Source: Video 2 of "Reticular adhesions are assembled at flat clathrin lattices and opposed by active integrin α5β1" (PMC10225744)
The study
The authors use cultured human U2Os cells to examine how the extracellular matrix under a cell relates to clathrin structures at its lower membrane and to integrin-based adhesions. They distinguish clathrin-coated pits (tracked events lasting 20-120 s) from flat clathrin lattices (longer than 120 s).

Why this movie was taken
It is part of the tests of surface coating. Dishes were coated with fibronectin (FN), then scratched with a needle to expose uncoated glass, so a single cell could sit on both surfaces. The cells carry GFP on the endogenous AP2 sigma subunit (AP2S1), a marker of clathrin-coated structures. Live TIRF imaging shows only the membrane near the dish. The display appears to be inverted greyscale, with AP2-GFP signal dark. Printed labels mark 'Glass' (uncoated, above the yellow line) and 'FN' (below); the line appears to mark the border. One frame per second; the printed clock runs from 0 to 326 s. No scale bar is visible.

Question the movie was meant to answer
Does the surface beneath a cell affect its AP2-marked structures and how long they last, and is any effect local or cell-wide?

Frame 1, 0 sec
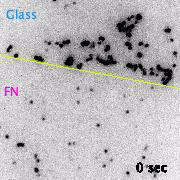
At its lower membrane this U2Os cell builds clathrin coats with the adaptor AP2, which binds PI(4,5)P2 and cargo receptors and recruits clathrin; AP2S1-GFP therefore reports where coats sit and, over time, how long they last. In a typical pit, the coat curves, pinches off a vesicle and loses AP2 within a minute or two. Flat lattices instead stay on the membrane, and in other work they are rich in integrin αvβ5, which binds vitronectin, a serum protein that readily adsorbs to bare glass. Fibronectin mainly engages α5β1 and promotes actin-linked adhesions. The scratch lets one cell meet both surfaces, so a cell-wide signal should change coats everywhere, whereas a contact-dependent one should change them only locally.

Already the membrane is divided. Over glass, AP2 gathers into large, dense, irregular patches, several lying right along the border, while over fibronectin it forms mostly sparse, small puncta of pit-like size, with a few larger ones. This favours local control within a shared cytoplasm, probably through the integrins engaged beneath each region. The large patches look like lattices or clusters of coats, but a single frame gives no lifetimes, so persistence remains to be tested.

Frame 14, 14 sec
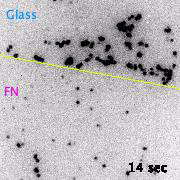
Over fibronectin, the cell is turning coats over within seconds. Several AP2 puncta that were well formed at the start fade away, some within about 5 s and another over roughly 10 s, while others grow from faint to strong nearby or appear at new sites. Growth probably reflects AP2 and clathrin adding to a nascent pit. Loss fits scission followed by uncoating, as PI(4,5)P2 is hydrolysed and Hsc70/auxilin strips clathrin, although AP2 alone cannot separate this from an abortive coat falling apart or a vesicle leaving the TIRF field. Not every site is so brief: some puncta and the larger coats there persist.

Over glass, the large patches hold their positions, while their edges and small neighbouring puncta gain or lose AP2. Such patches could therefore be stable overall yet still exchange AP2 or bud at their margins. The contrast in turnover strengthens the case for local control, but 14 s falls far short of the 120 s needed to call them lattices.

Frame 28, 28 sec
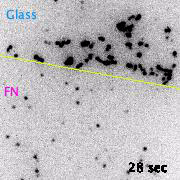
Over fibronectin, the cell is now dismantling even its larger coats. One strong AP2 site holds for most of the interval, then loses much of its signal in the last few seconds. In two neighbouring doublets, one member fades ahead of the other, so these look like adjacent coats finishing independently rather than single lattices. The abrupt loss fits scission and uncoating, though AP2 alone cannot prove it. Assembly is slower: the site beside the FN label, faint in the first seconds and about half loaded by 14 s, keeps gaining AP2 until 28 s, and new puncta appear just below the border.

Over glass, the large patches keep their positions and overall outlines, yet small puncta beside them dim or appear. Glass therefore does not abolish short-lived coats; it seems to add a stable population, probably held by local integrin-matrix contacts. At 28 s, lattice lifetime remains unproven.

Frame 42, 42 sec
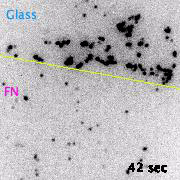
Over fibronectin, the cell renews its pits one by one: a coat dims while another assembles close by. One strong AP2 site in mid-field holds until about 33 s, then fades over roughly 5-10 s, as a faint neighbour gains AP2 and a third appears beside them. These neighbours start and finish out of step, which fits separate pits drawing on a common AP2 pool, perhaps at a favoured patch of membrane. Another coat below the border stays strong to about 38 s, then loses some two thirds of its AP2 by 42 s, leaving a weak remnant. A loss over several seconds fits scission followed by uncoating, but gradual disassembly could look the same. Some coats here do last through the interval, including the one beside the FN label, which enlarges.

Over glass, the large patches stay in place with only small changes in outline, while new puncta form farther from the border. Pit initiation thus continues on glass alongside the stable coats, supporting local stabilisation rather than a cell-wide block. At 42 s, the patches still fall short of the 120 s lattice criterion.

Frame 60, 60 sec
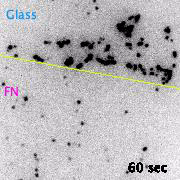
Over glass, the cell now dismantles one of its mid-sized coats. A compact AP2 structure in the row behind the border holds to about 45 s, loses much of its signal by 48 s, and leaves only small puncta by 51 s. Such a quick loss fits scission and uncoating, or a sudden breakup of the coat, so only some of the larger glass coats are stable. The biggest patches keep their places while their outlines shift slightly, probably through AP2 exchange or budding at their edges.

Over fibronectin, pits keep cycling. One coat below the border is strong to 44 s and almost gone by 46-48 s; its neighbour lasts to about 55 s, then fades over the next 5-6 s. Deeper in this region, a faint site builds steadily into a strong coat over about 10 s, so assembly again tends to be slower than loss.

The main glass patches have now lasted 60 s, outliving many fibronectin coats but reaching only half the lattice cutoff.

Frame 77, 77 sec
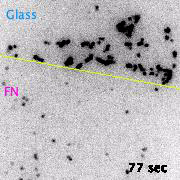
Over fibronectin, the cell is clearing several mature coats, each on its own schedule. The strong coat beside the FN label loses most of its AP2 between 62 and 69 s, leaving a few small puncta. It had been loading since the first seconds, so it lasted about 65 s, within the pit range. A deeper coat falls from strong to weak between 62 and 68 s, one in mid-field goes between 66 and 72 s, and the one above it fades over about 8 s, from 69 to 77 s. The staggered losses argue against one cell-wide trigger and fit separate scission and uncoating events. AP2 returns to the deeper site within seconds, with a neighbour beside it, probably a reused initiation spot, and other puncta strengthen elsewhere. One or two coats persist throughout.

Over glass, the main patches outlast all this turnover with only small changes in outline. One compact coat behind the border has shrunk to about half its area since 42 s, so not every glass coat is held equally. At 77 s the patches still need over 40 s to meet the lattice criterion.

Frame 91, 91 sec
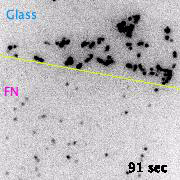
Over fibronectin, the cell is starting a new round of pits as older ones finish. Two sites, one just below the border and one deep in the region, build from faint to clear puncta over the 14 s, as AP2 and probably clathrin accumulate. New weak puncta appear below the FN label by about 86-89 s. Meanwhile one coat loses most of its AP2 between 79 and 82 s and another dims between about 84 and 89 s, again fitting scission and uncoating. The first site later regains weak AP2, either from a remnant or a fresh start. A few coats persist, including one close to the border, so fibronectin does not make every coat brief.

Over glass, an isolated punctum far from the border fades between about 79 and 84 s, showing that short-lived coats still finish there. The large patches hold their places while small lobes gain or lose AP2, consistent with exchange or budding at their margins. At 91 s they remain about 30 s short of the lattice cutoff.

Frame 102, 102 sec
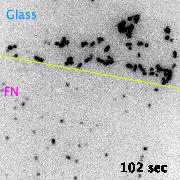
Over fibronectin, the cell keeps loading new pits while older ones finish. One mid-field site builds from faint to strong over the 11 s, and a deeper site becomes a strong coat by about 98 s; two sites nearer the border gain AP2 more gradually. In the same interval, a strong coat below the border fades stepwise from about 95 s until only a trace remains, and a deeper one largely disappears by 98 s. This is again asynchronous turnover, although the slower fade could be coat disassembly rather than a single scission event.

Over glass, the coats are not inert. One compact coat touching the border shrinks, mostly after 98 s, and a member of the row behind it becomes smaller, while a neighbouring coat elongates. Small gaps also open within the largest cluster, suggesting that it is several adjoining coats, with AP2 leaving locally while the rest stays anchored. The main patches have now persisted for 102 s, still 18 s short of the lattice cutoff.

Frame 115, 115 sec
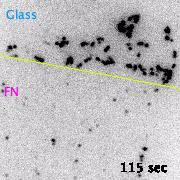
Over fibronectin, the cell clears a cluster of pits faster than it replaces them, so this region loses about a quarter to a third of its AP2 puncta. Two deeper coats fade within about 4-7 s, one of them gone by about 109 s, and a coat near the FN label dwindles to a trace. Below the border, one punctum disappears by about 110 s while its neighbour builds up to 115 s. Another site peaks at 104-110 s and is nearly gone by 114 s. It had held weak AP2 since the early 80s, so the whole cycle took about 30 s, within the pit range. New pits load nearby, so initiation continues.

Over glass, the main patches keep their places but lose AP2 at their margins. The elongated patch opens a gap and now covers about a third less membrane than at 77 s, a small coat at the border dims and another behind it shrinks; together the glass coats cover roughly a sixth less than at 77 s. Part of the decline is therefore shared by both surfaces, perhaps through less AP2 or PI(4,5)P2 at the membrane or a slight focus change, on top of the local difference. The patches, present since the first frame, are 5 s short of the lattice cutoff.

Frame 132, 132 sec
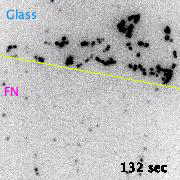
Over glass, the cell's main AP2 patches have now passed the 120 s cutoff, having kept their places since the first frame, so they meet the study's working definition of lattices. The test applies to each patch as a whole; individual coats within may still be replaced. AP2 redistributes locally: the gap in the elongated patch closes, while a gap opens in the largest cluster. Smaller coats on glass also shrink or fragment, including half of one at the border, so stability varies even on this surface.

Over fibronectin, coats are again lost a little faster than they are replaced. Two puncta near the border vanish between about 118 and 123 s, and two strong deeper coats dim from about 123 s. Yet a deep site builds into a strong coat by about 126-132 s, and others appear near the FN label, so initiation continues and bleaching alone cannot explain the sparser field. A few small sites here, including the two that are dimming, have also held AP2 since the first frame. Their signal has swung several-fold, so each may be a run of pits at one spot or one fluctuating coat. Duration alone therefore does not separate the surfaces; large, fixed patches occur only over glass, which still supports local stabilisation.

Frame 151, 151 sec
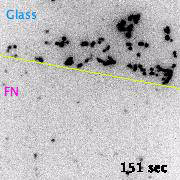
Over glass, the cell now adds AP2 to coats around its lattices, so the surface favours growth as well as persistence. A small coat touching the border fills from a thin remnant into a compact, strong structure, mostly after 141 s. Loose puncta in the row behind it consolidate by about 148-151 s, and two isolated puncta farther back strengthen. The elongated patch thins at one end while bulging at the other, and lobes of the largest cluster shift, probably through local AP2 exchange. These patches have now held their places for 151 s.

Over fibronectin, turnover continues. A strong deep coat holds to about 141 s, is down to about half by 145 s and weak by 150 s, which fits uncoating or disassembly. A mid-field site that had held AP2 since the first frame flares to a peak near 143 s and halves by 148 s, a fluctuation on an existing structure rather than a very brief pit. Two deep sites reload AP2, both at spots that had not emptied. AP2-covered area on glass rises by about 6% as fibronectin puncta fall further in number, so the surfaces now diverge, which argues against simple depletion or bleaching.

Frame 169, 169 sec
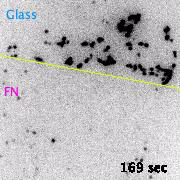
Over glass, the cell keeps consolidating coats while the lattices hold, now for 169 s. In the row behind the border, two loosely joined puncta merge into one compact structure by about 163 s, either by AP2 filling the membrane between them or by adjacent coats growing until TIRF cannot separate them. A thin remnant near the border gains AP2, as does an isolated punctum farther back, while its neighbour dims and another small coat fades. Gain is therefore site by site, not a uniform rise across glass.

Over fibronectin, the cell replaces pits rather than simply losing them. One deep coat declines from about 157 s, is half gone by 160-161 s and nearly gone by 169 s. In mid-field, a weak punctum that never loads fully fades, as an abortive coat might, and the site that had held AP2 since the first frame finally empties by about 167 s. At some 165 s it outlasted the 120 s cutoff while staying pit-sized, so it is either a small, fluctuating lattice or serial pits at one spot. Meanwhile a deep coat strengthens and persists, and new sites load AP2 nearby and below the FN label, so the sparse field does not reflect a shutdown of assembly.

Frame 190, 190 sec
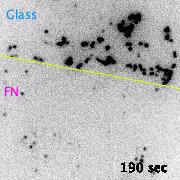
Over fibronectin, the cell replaces mature coats with new ones a short distance away. The strongest deep coat, probably the one I described as persisting at 169 s, holds to about 177 s, halves by 181 s and is nearly gone by 187 s, with faint puncta left beside it. A neighbouring coat drops to about two thirds within a second or so near 182 s and then declines slowly, and a weaker one beside it disappears between 175 and 181 s, as two nearby sites load AP2 into clear puncta. Beside the FN label, one coat fades by about 179 s while another builds and then persists. The losses fit scission and uncoating, although AP2 alone cannot exclude disassembly, and these close handovers suggest reused initiation zones. Faint puncta also appear below the border.

Over glass, the lattices have held for 190 s. A two-lobed coat becomes one compact spot by about 183 s as one lobe loses AP2, while a small coat at the border thins and separates by 187-190 s. A gap in the largest cluster fills in. The cell thus remodels parts of its glass coats, including dismantling small ones, without displacing the anchored patches.

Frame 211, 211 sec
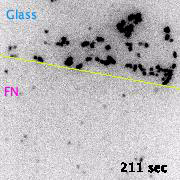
Over fibronectin, the cell is finishing pits faster than it loads new ones, leaving this region sparser than at 190 s. The coat beside the FN label stays strong to about 201 s, then loses about half its AP2 by 203-204 s. Another, just below the border, builds to about 201 s and falls to a third by 206 s, where it levels off. That border site has held AP2 since about 25-30 s, so it is no ordinary pit: either a small, fluctuating lattice or repeated pits at one spot. The close timing of the two losses may be chance, since the deep pair had already faded by 197 s. One deep site later regains weak AP2, and another site below the border slowly strengthens, so initiation continues.

Over glass, the lattices have held for 211 s, and the largest cluster now covers about 30% more membrane than at 132 s. A loose coat beside the elongated patch condenses by about 201 s, and a thin border coat farther along fills into two compact lobes. A punctum well behind the border peaks near 207 s and has lost almost half its AP2 by 211 s, probably a small pit or a vesicle near the membrane. Glass thus still supports brief events beside its anchored patches.

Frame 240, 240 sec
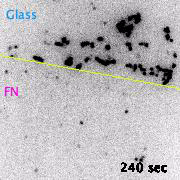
Over glass, the cell trims one part of a lattice while the rest holds. A lobe on the elongated patch shrinks from about 216 s, stands apart as a small punctum by 230 s, and is gone by 240 s, while the patch's opposite end fills in. This fits a pit budding from the lattice edge, though local disassembly is equally possible. Nearby, the weak member of a pair gains AP2 by about 225 s, and the two-lobed border coat merges into one bar. The main lattices have now lasted 240 s, twice the cutoff.

Over fibronectin, the cell starts a fresh round of pits. The coat below the border that I saw strengthening is lost by 225 s, while a deeper site, empty at 211 s, builds steadily to a strong coat by about 228 s and persists. Another mid-field site becomes strong by 230 s. A third peaks near 220 s and is gone by about 234 s; with roughly 25 s of visible AP2 it falls at the short end of the pit range. Initiation there clearly recovers from the lull at 211 s, but the coats remain small and separate.

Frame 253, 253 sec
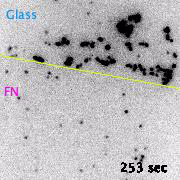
Over fibronectin, the cell starts pits faster than it finishes them, so this region repopulates with small, separate AP2 puncta. A group just below the border, partly visible by 240 s, builds steadily through the interval, and others load AP2 below the FN label, in mid-field and deeper. Meanwhile one strong mid-field coat begins to dim by about 245-247 s and holds about two thirds of its AP2 at 253 s, and a deep one fades to a trace. Starts at scattered sites probably reflect chance clustering of independent nucleation events, though a brief rise in available AP2 or PI(4,5)P2 is possible. The recovery further weakens bleaching or AP2 exhaustion as the cause of the earlier lull.

Over glass, the lattices have held for 253 s. The gap in the largest cluster fills in, the elongated patch gains a small lobe on its upper edge by about 251 s, and a compact border coat thins. A compact coat behind the border that was well formed at the start is now only a faint remnant, so a glass coat can also be dismantled slowly. Even with fibronectin initiation high, coats there stay pit-sized, so the surface seems to govern coat growth more than the ability to start one.

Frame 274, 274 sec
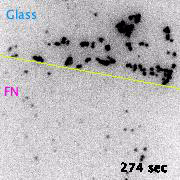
Over fibronectin, the cell replaces pits about as fast as it clears them, so this region stays as populated as at 253 s. Of the border group that built up before 253 s, two members are gone by about 266 s while another persists. The lost ones had been visible for roughly 30-35 s, within the pit range, so they probably completed ordinary pit cycles. In mid-field, one strong coat holds to about 265 s and loses over half its AP2 by 275 s, and its neighbour fades to a trace in the same seconds. Meanwhile two new puncta appear beside them by 267 s and load AP2, and two deep sites strengthen as a neighbouring one is lost. Nearby coats thus remain out of step in their starts and finishes.

Over glass, the lattices have held for 274 s. A loose pair near the border condenses into one coat, while a bar-shaped coat separates into two puncta and a lobe detaches from another. AP2 is probably leaving the joining membrane while the neighbouring coats stay anchored.

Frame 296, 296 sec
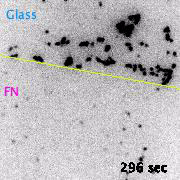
Over fibronectin, the cell finishes the last of its border pits while it loads others deeper in. Just below the border, two AP2 puncta both weaken by about 281 s and are gone by about 288-292 s. The one from the group that built from the 240s lasted about 45 s; its neighbour had been visible since about 220 s, so it lasted about 70 s. Both fall within the pit range. A site below the FN label strengthens by 281-285 s, holds to about 292 s and has lost about half its AP2 by 296 s. In mid-field, one coat is lost as a neighbour that had faded reloads by about 289 s, another close handover. A punctum also appears by the border, opposite the lattices, at the same spot that held a coat until about 225 s, so this looks like a reused site.

Over glass, the lattices hold their places at 296 s. An isolated faint punctum behind the border becomes strong by 285 s and persists, and a compact coat in the row widens into a bar as a smaller one nearby shrinks. AP2 therefore still loads on glass while nearby fibronectin coats disappear, again favouring local control.

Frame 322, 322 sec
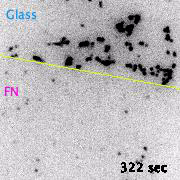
Over fibronectin, the cell keeps cycling small pits. A strong mid-field coat holds to about 309 s, fades by 313 s and is almost gone by 318-320 s. The punctum by the border opposite the lattices peaks near 310 s and is nearly gone by about 318 s, having lasted about 35-40 s, a typical pit. Meanwhile AP2 builds gradually at a deep site, then at another and just below the border by 318-322 s. One deep coat persists.

Over glass, the isolated punctum that seemed to persist at 296 s loses most of its AP2 between 309 and 313 s, ending about 30 s at full strength. An earlier coat had occupied the same spot, so glass too has reused sites with pit-like cycles; a new punctum forms elsewhere behind the border. A row coat extends a thin arm and gaps widen in the largest cluster, yet the lattices have held for 322 s.

Both surfaces thus support short-lived coats, but only glass also supports large, lasting patches, which favours local control. αvβ5 remains the probable anchor, but this movie labels no integrin and shows one cell.

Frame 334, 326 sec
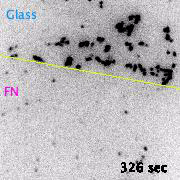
In the last seconds of the movie, up to 333 s on the printed clock, the cell is still turning over fibronectin pits while its lattices stay put. The closing image repeats the one at 326 s and adds nothing. Over fibronectin, the deep coat far below the FN label loses about a quarter of its AP2 by 326 s and most of it by 333 s, and another deep coat goes from strong to nearly gone between about 325 and 331 s, which fits scission and uncoating or disassembly. A site below the border roughly doubles its AP2 into a strong coat, and others near the FN label gain more gradually, consistent with pits still loading.

Over glass, the thin arm I described on a row coat loses AP2 and pulls apart from the main body, so it was a transient extension or a small neighbouring coat rather than stable lattice growth. The main lattices hold their places.

These lattices were present at the first frame and remain at 333 s, so that is a minimum lifetime for the patches, though not for each coat within them. Large, lasting patches confined to glass beside small, cycling coats on fibronectin support local control within one cell. The mechanism, probably integrin-matrix contact, remains untested here.

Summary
Clathrin coats use AP2 to gather cargo and hold clathrin at the membrane. A pit loses AP2 when it pinches off and uncoats, or when it falls apart, whereas a lattice stays attached. From 0 s, this cell kept large AP2 patches over glass and mostly small, separate puncta over fibronectin. On fibronectin, a typical coat rose over about 12 s and fell over about 6 s, with some losses largely done in 2-4 s, as at 44-46 and 201-203 s. Losses and starts were staggered, so the region thinned after about 105 s, was sparsest near 211 s and partly refilled by 253 s. A few small fibronectin sites nevertheless held AP2 for more than 120 s, with signal that swung several-fold. On glass, the main patches held their places, passing the 120 s lattice cutoff by 132 s and remaining at 333 s, the end of the printed clock. They were not inert: covered area dipped by about a sixth between 77 and 115 s and recovered by 211 s, gaps opened and filled, and small coats came and went. One compact coat shrank to a faint remnant by 253 s. AP2 therefore cycled in both regions, but large, lasting assemblies were maintained only over glass, probably through integrin-matrix contacts that this movie does not label.

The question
The movie answers partly. Within what the background describes as one cell, AP2 structures differ sharply across the border throughout, with large persistent patches on glass and small coats on fibronectin. By automatic tracking, about 30% of AP2 tracks on glass lasted over 120 s, against about 5% on fibronectin; the study's recordings of separately coated dishes show the same direction (about 29% on uncoated, 2% on fibronectin). Because the two regions share a cytoplasm, this strongly favours a local effect over a cell-wide one, although the partly shared dip near 115 s suggests a modest common influence, or a slight focus change, as well. It cannot prove causation: this is one cell, the patches existed before imaging, and scratching may change roughness or adsorbed proteins as well as remove fibronectin. Tracking also cannot tell one long-lived small coat from successive pits at one spot.

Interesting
1. Fibronectin sites recur or persist. One mid-field site held AP2 from 0 to about 165 s, was empty for most of the next 45 s, then reloaded and stayed occupied to 333 s with deep dips; another, by the border, was occupied from about 25 to 225 s and again from about 280 s. These may be reused initiation hotspots or fluctuating small lattices. The occupancy is fairly certain, its cause is not. Clathrin and dynamin markers would separate these.

2. The largest glass cluster opens and closes internal gaps while staying in place, and spread by about 30% between 132 and 211 s before partly receding. It may be several adjoining coats on a stable adhesive scaffold, with local budding. I am fairly sure of the remodelling, less of budding. AP2 photobleaching recovery, dynamin imaging and platinum-replica electron microscopy would test this.

3. Glass is not uniformly rich in coats: many lie near the border, while wide areas farther back hold few. Adsorbed ligand, roughness or membrane proximity could matter. The pattern is clear here, but its generality is unknown. Micropatterned fibronectin on smooth glass, with labelled vitronectin and αvβ5 and a membrane-height measurement, would distinguish these.

